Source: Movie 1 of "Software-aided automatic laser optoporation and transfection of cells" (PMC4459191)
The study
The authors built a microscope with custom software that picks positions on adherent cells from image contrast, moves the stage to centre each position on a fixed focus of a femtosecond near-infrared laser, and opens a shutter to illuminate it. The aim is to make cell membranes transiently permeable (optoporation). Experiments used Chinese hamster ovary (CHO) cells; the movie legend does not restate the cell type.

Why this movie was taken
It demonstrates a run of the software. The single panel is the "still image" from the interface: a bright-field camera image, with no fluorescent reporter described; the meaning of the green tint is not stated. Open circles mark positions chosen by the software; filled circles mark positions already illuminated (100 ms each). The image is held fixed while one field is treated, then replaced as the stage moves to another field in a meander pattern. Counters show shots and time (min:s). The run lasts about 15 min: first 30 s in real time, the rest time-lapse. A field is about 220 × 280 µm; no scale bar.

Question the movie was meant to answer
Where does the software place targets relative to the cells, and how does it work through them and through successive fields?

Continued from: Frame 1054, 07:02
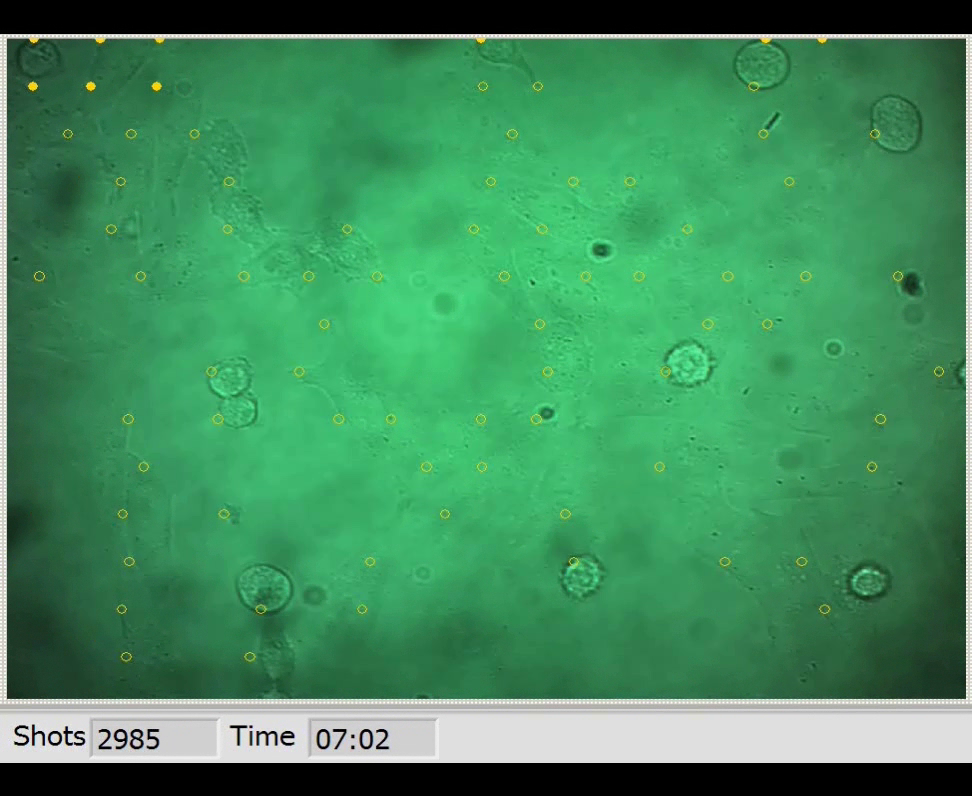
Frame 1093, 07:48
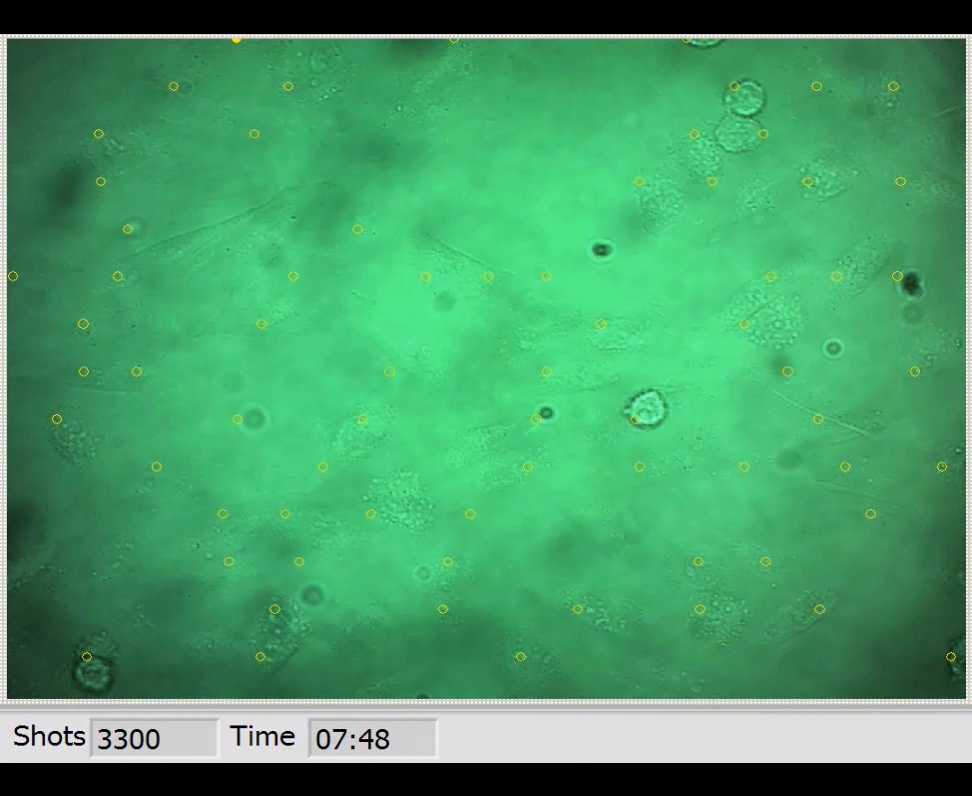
Cells at field borders can now be shown to be exposed to targeting from two adjoining fields. A refractile, lobed clump cut off at one field's edge at 07:34 continues from the opposite edge at 07:41, which supports my earlier inference that fields adjoin. Its grape-like form suggests blebbing, dying cells, although it has few marks despite its strong contrast, and the image predates most shots nearby.

Shots keep a steady pace, 315 in 46 s. The current layer, with about 70 targets and one illuminated, is mostly flat cells with granular, probably perinuclear patches. Many targets sit on the edge the row sweep reaches first, as on several granular cells and the rounded cell right of centre. The software probably marks the first contrast step and then enforces spacing, so entry would favour one flank rather than a functional site. Both partners of the upper touching pair are marked, about a second apart. Permeability remains unseen.

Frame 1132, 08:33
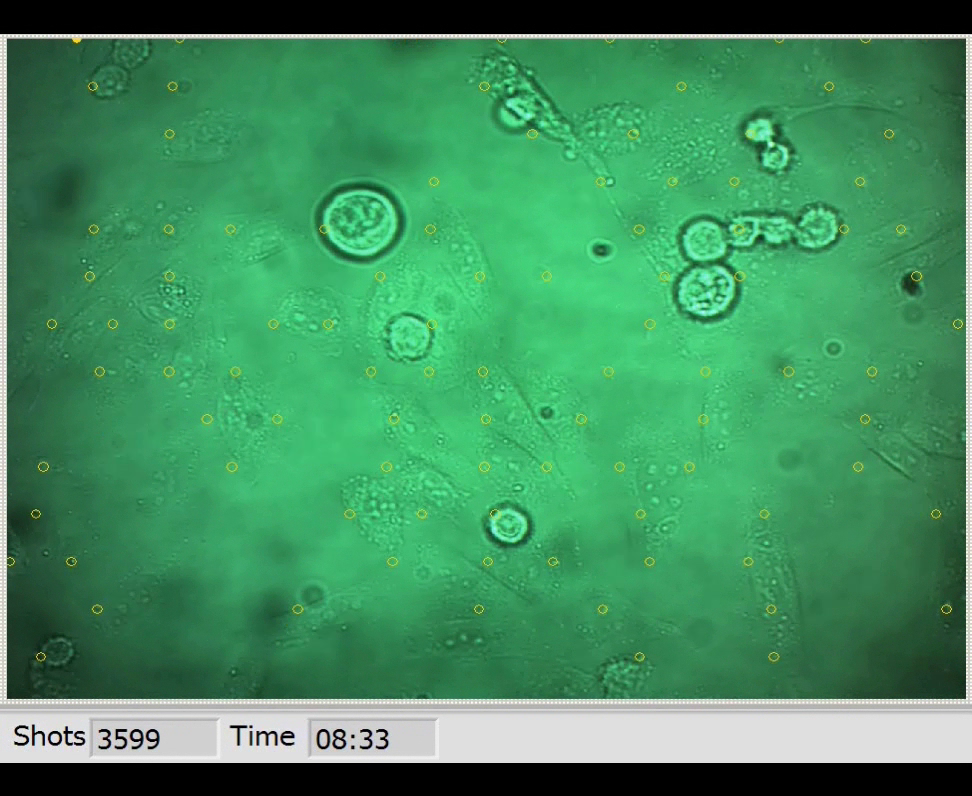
The laser has passed through a lightly targeted stretch and reached a crowded, partly stressed group of cells. The five completed fields took 299 shots in 45 s, about 60 per field, whereas this denser layer carries roughly 95 targets, one illuminated, again matching cell cover.

Many spread cells here show large clear vesicles. Above them are a beaded, retracting cell, two small refractile bodies that may be apoptotic, and a knobbly strand joining rounded cells. The image predates this field's shots, so the state of most of these cells cannot be a response to them. The largest rounded cell, about 23 µm across with clumped contents, could be polyploid, arrested in mitosis or swollen.

That cell's target lies on the flank the sweep reaches first, but the rounded cell below it is marked on the opposite rim, so my first-edge rule is only a tendency. This smaller cell seems to overlie a spread one, so at fixed focus the shot might open either. Permeability remains unseen.

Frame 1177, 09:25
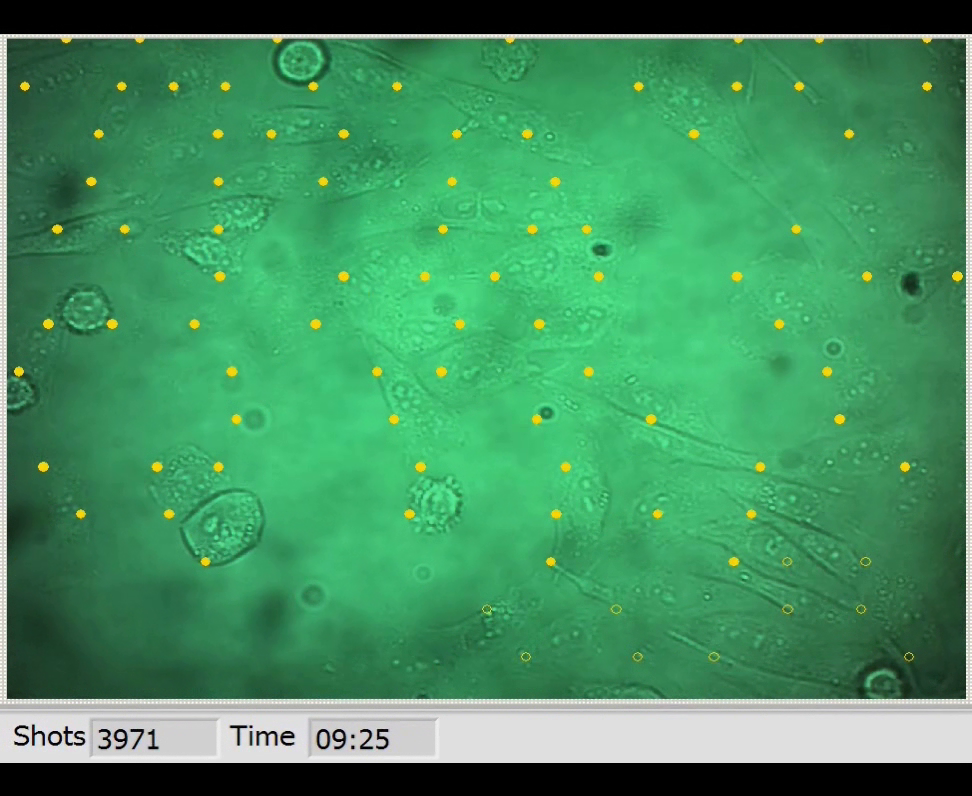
Cells continue to receive doses set by cover and shape, 372 shots in 52 s (about 140 ms each). A spindle-rich layer at 09:01 took about 120 hits, a sparser one at 09:08 about 79. The current field has about 90 targets, ten still open, mostly among aligned spindle cells at lower right; the nearly featureless lower-left corner has none.

Several cells have probably been hit again before resealing. The rounded cell at the upper edge was struck on opposite rims about 1.3 s apart. The granular cell at lower left took two consecutive shots on its flanks. In the touching granular pair at upper left, which looks partly spread, one shot fell at the contact, so it might open either cell; the lower partner was hit again within about a second.

The large angular cell, hit on its lower edge, may be partly spread or retracting. The scalloped one below centre resembles a blebbing cell and was hit on its rim, but the held image predates these shots. Permeability remains unseen.

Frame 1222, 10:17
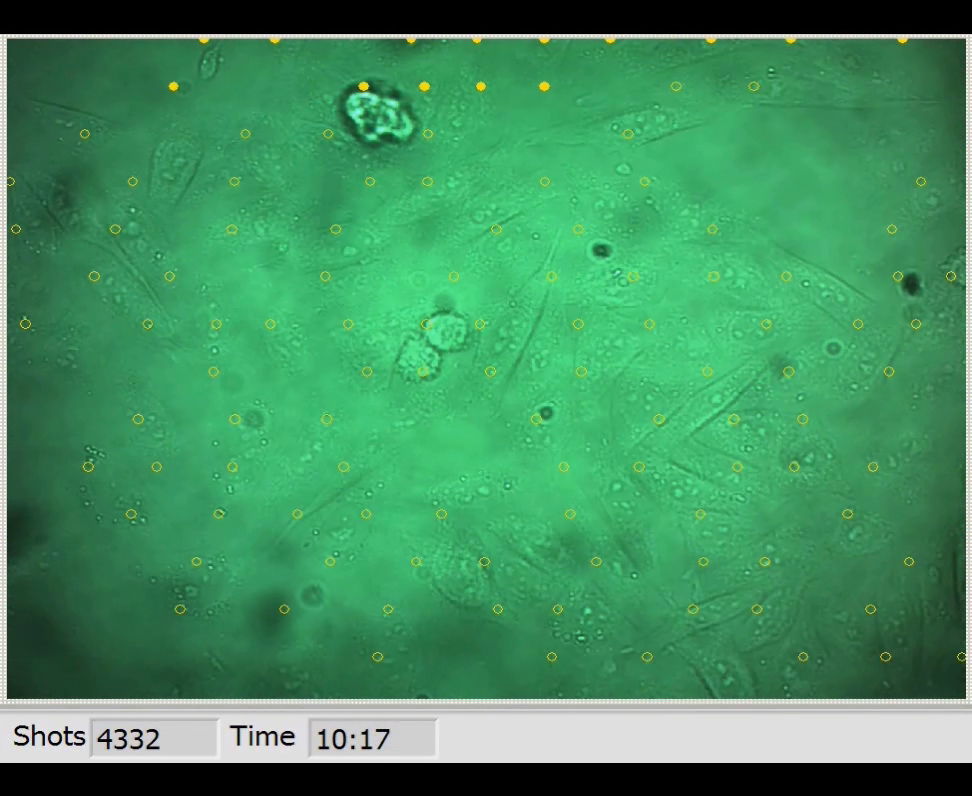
The cells' share of hits falls and rises again with cover: 361 shots in 52 s (about 140 ms each). An overlapping spindle-rich layer at 09:43 took roughly 120 hits, while the next three patchier fields averaged about 70. The current layer carries around 110 targets, 14 illuminated, although most cell outlines are faint. Granules and vesicles inside spread cells probably supply enough contrast, so I would qualify my earlier link between low contrast and few hits: cover and internal texture matter more than sharp outlines.

Rounded cells stay unevenly dosed. The equal-sized touching pair at 09:50, possibly recent daughters, was marked only beside its rims, and the rounded cell right of centre at 10:10 had no mark on it. Here, the strongly refractile, lobed clump was hit on its rim; if it is dying, its membrane may already leak and the shot delivers little. Each partner of the granular central pair awaits one shot, about 1.3 s apart. Permeability remains unseen.

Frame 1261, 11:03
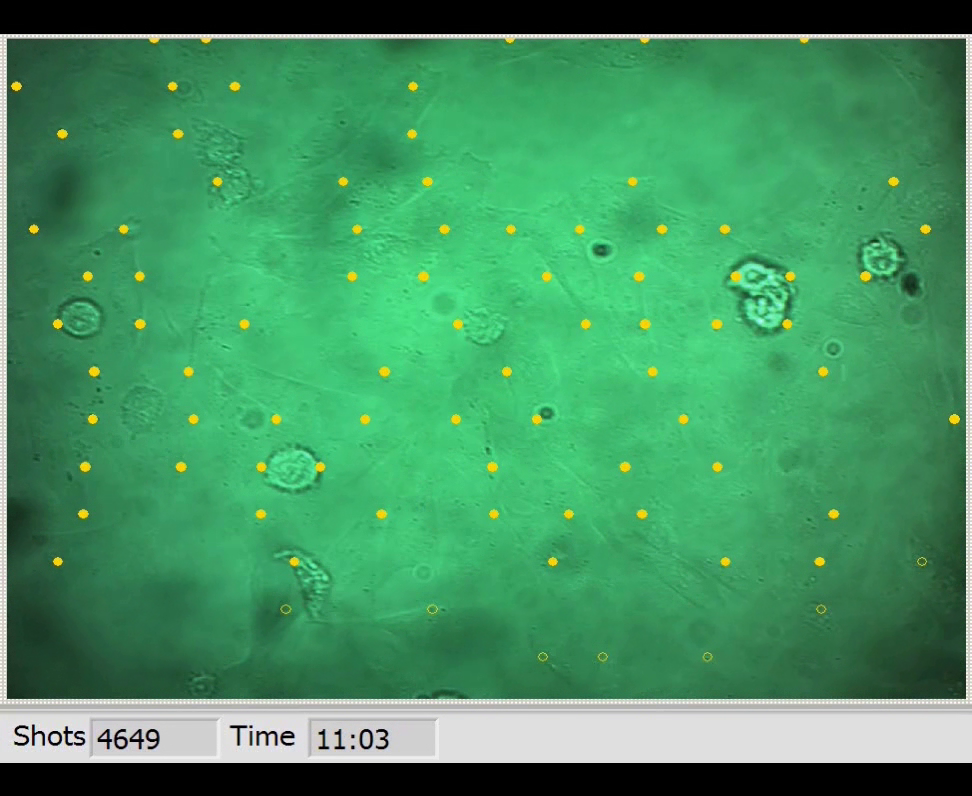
The laser has left the crowded layer, whose central granular pair received its two shots by 10:24, for a sparser stretch with more rounded cells. The rate holds (317 shots in 46 s, about 145 ms each), but the fields fall from about 113 targets to roughly 70 in each of the next two, and the current one has 83, seven still open.

At 10:38 at least seven smooth or granular rounded cells stood among few spread ones, too many to be mitotic alone. Poor attachment or stress is probably also involved.

In the current field, the refractile lobed clump took two consecutive rim shots, then a third about a second later. The rounded cell at lower left was hit on opposite flanks about 150 ms apart, probably before any repair, while the faint granular cell above it went unmarked. The crescent-shaped cell below looks retracted, but its shape predates its shot. Permeability remains unseen.

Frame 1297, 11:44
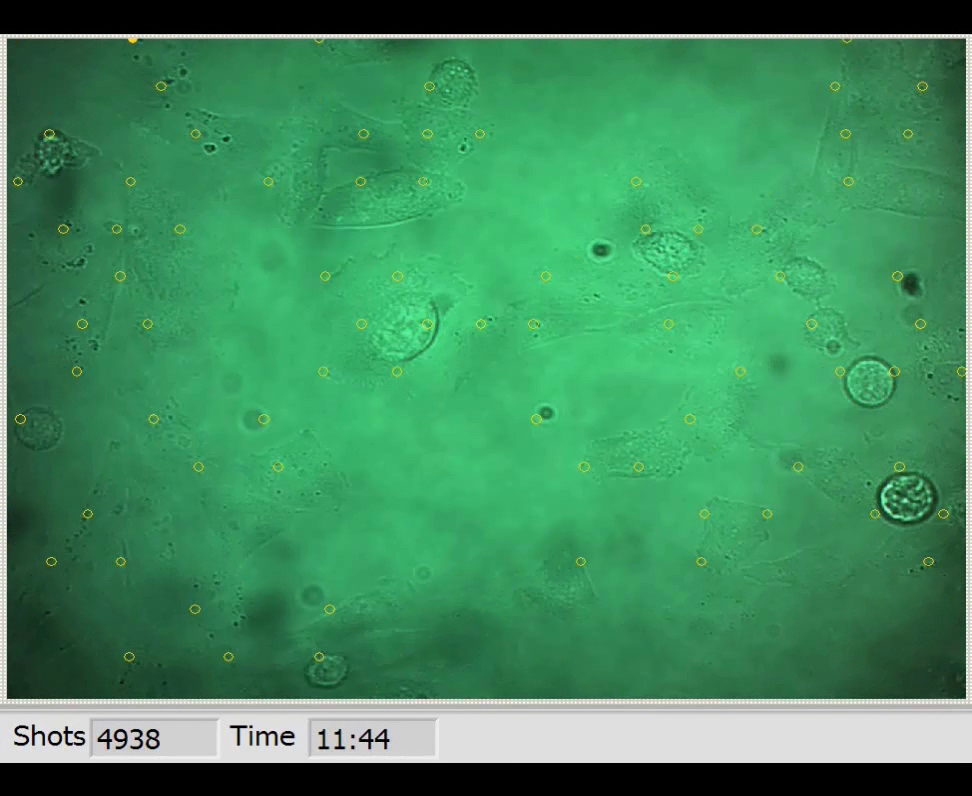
The laser has crossed a better-covered stretch, so cells took more hits per field: three completed fields averaged about 94 shots, at a steady 140 ms each (289 in 41 s). The aligned spindle cells at 11:10 drew dense rows, again matching cell cover. The current, patchier layer carries about 76 targets, one illuminated.

Here the smooth rounded cell at right has consecutive targets on opposite flanks, so its second hit would come well before repair. The more refractile cell below it has targets at its upper rim and, one row later, lower flank. The large, partly domed cell left of centre is due one hit inside its body and another near its lower edge; its crescent-like border suggests it is spreading or retracting. The lens-shaped spread cell above is targeted only along its upper side.

About four targets abut fixed optical spots, so pulses triggered by these artefacts are probably only around 5% of this field's dose. The held image predates nearly every shot here; permeability remains unseen.

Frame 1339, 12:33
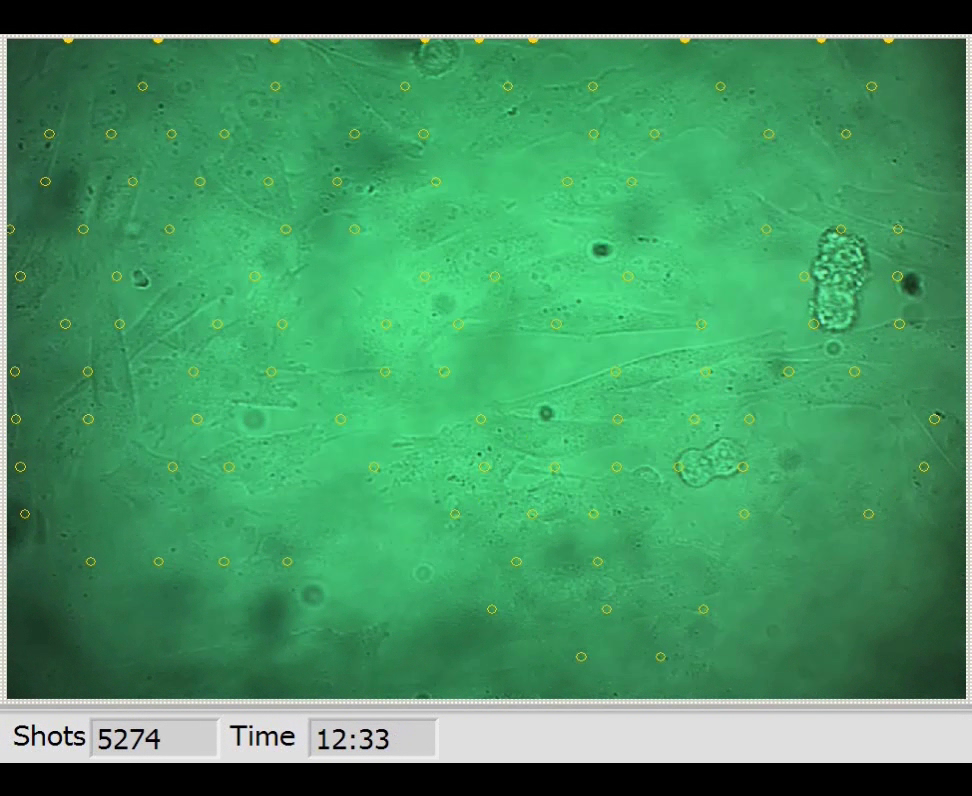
Cells took more hits again as the laser crossed from sparse to well-covered culture: 336 shots in 49 s (about 145 ms each), with completed fields taking roughly 75, 68, 105 and 80. At 12:09 about ten rounded cells lay over a textured spread layer; most of that field's marks fall on the layer, so rounding adds little to the total. Its largest rounded cell, about 22 µm across, carried two consecutive targets on opposite flanks and a third at its lower rim, due about a second later. All three were completed, the second probably well before any resealing.

The current layer of aligned spindle cells carries about 106 targets, nine illuminated. The refractile, granular clump at right has marks on or beside its rim in three successive rows; its beaded surface suggests blebbing cells, perhaps already leaky. The two-lobed body below has consecutive targets at opposite ends. If it is a dividing pair with an open cytoplasmic bridge, cargo or calcium entering one lobe could reach the other. Both shapes predate these shots, and permeability remains unseen.

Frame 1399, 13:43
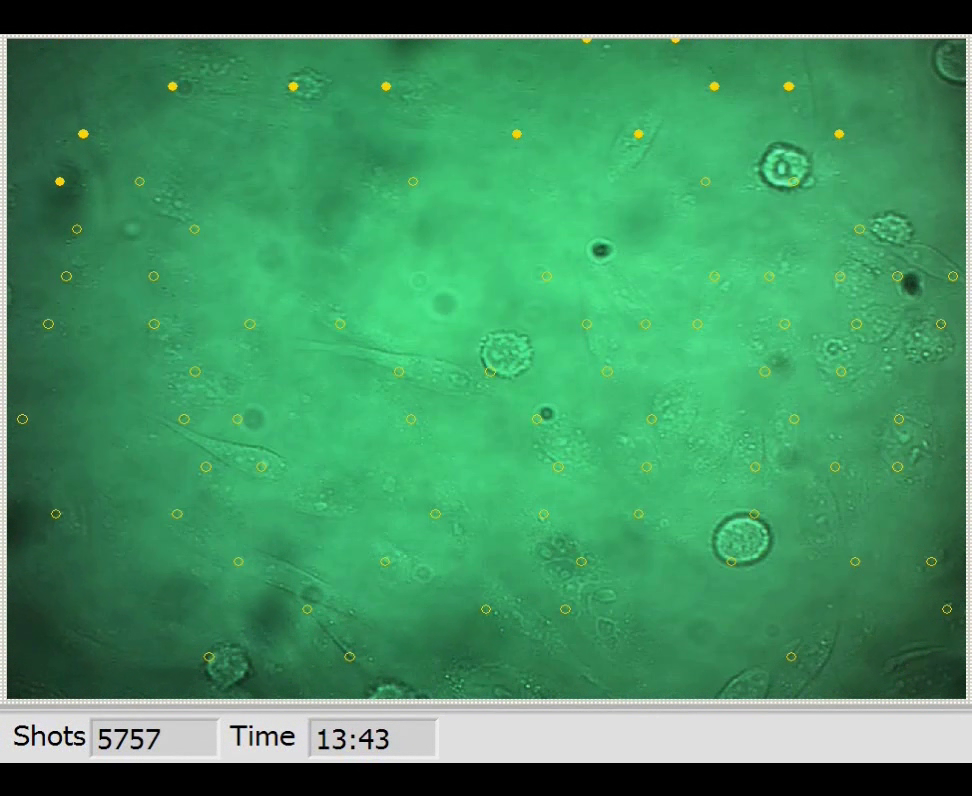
The cells have passed from a dense spindle layer into a sparse stretch where rounded cells predominate, so hits per field fall by about half. The rate holds (483 shots in 70 s, about 145 ms each), but fields drop from roughly 110 shots to about 80, then near 60; the current one has about 77 targets, 12 illuminated. Many rounded cells here are smooth and single, with few spread neighbours, so weak attachment probably explains more of them than mitosis.

Rounding also shortens the interval between hits. At 13:32 the largest, about 21 µm across, had been hit on two rim positions, three shots or about 0.4 s apart. The smooth cell at lower right has targets on upper and lower rims four shots apart, well before likely repair. If its cortex is under high tension, as in mitotic cells, resealing could be slower. The spindle cell at lower left awaits consecutive hits, while the granular cell near the right edge is marked only outside its outline. Permeability remains unseen.

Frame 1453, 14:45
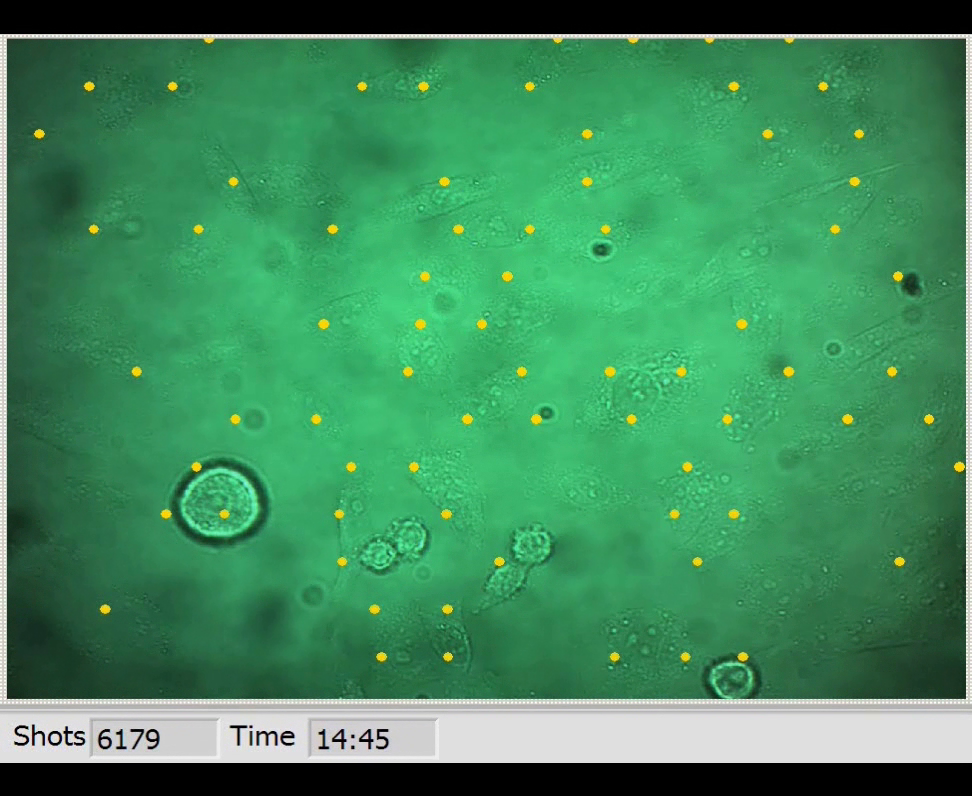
The laser has finished a cell-poor stretch and a moderately covered layer, so the cells' share of hits falls sharply and then recovers. The rate holds (422 shots in 62 s, about 145 ms each). Recent fields took roughly 55 to 70, then the nearly featureless layer at 14:35 took 31. At least four of those abut fixed optical spots, so my earlier 5% estimate for artefact-driven pulses is too low for sparse areas.

The current layer took 72, all illuminated. Its largest rounded cell, about 25 µm across, was hit on its upper rim and inside its body about 0.9 s apart, with another shot just outside its rim. It may be polyploid, mitotic or swollen, but that shape predates these shots. The nearby granular touching pair, perhaps recent daughters, has a mark only outside its outline.

After 6,179 shots, the run shows unequal exposure; permeability and survival remain unseen.

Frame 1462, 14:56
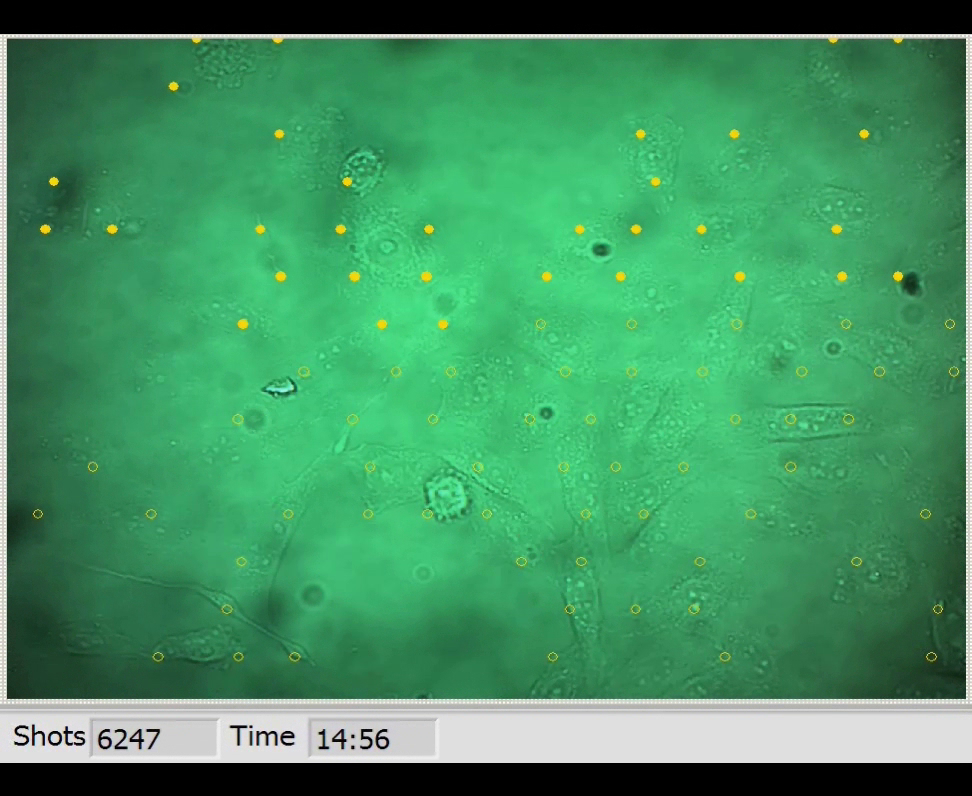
Cells again take hits in proportion to cover as the laser leaves a nearly bare stretch. The field at 14:49 carried about 36 targets, with its centre almost untouched and roughly four marks beside fixed optical spots. The current field carries about 87, with 32 illuminated and most open ones over the spread and spindle cells of the lower half. The rate holds, 68 shots in 11 s.

One large spread cell, its nucleus clearly visible, has been flanked by two consecutive pairs of shots about a second apart. If all four landed on it, repair would probably overlap with new injury, although none struck the nucleus. The rounded cell above was hit on its rim. The beaded refractile cell has a rim target still open, so its stressed, perhaps blebbing, surface predates any shot in this field. The bright spindle at right awaits consecutive hits within its body. Permeability and survival remain unseen.

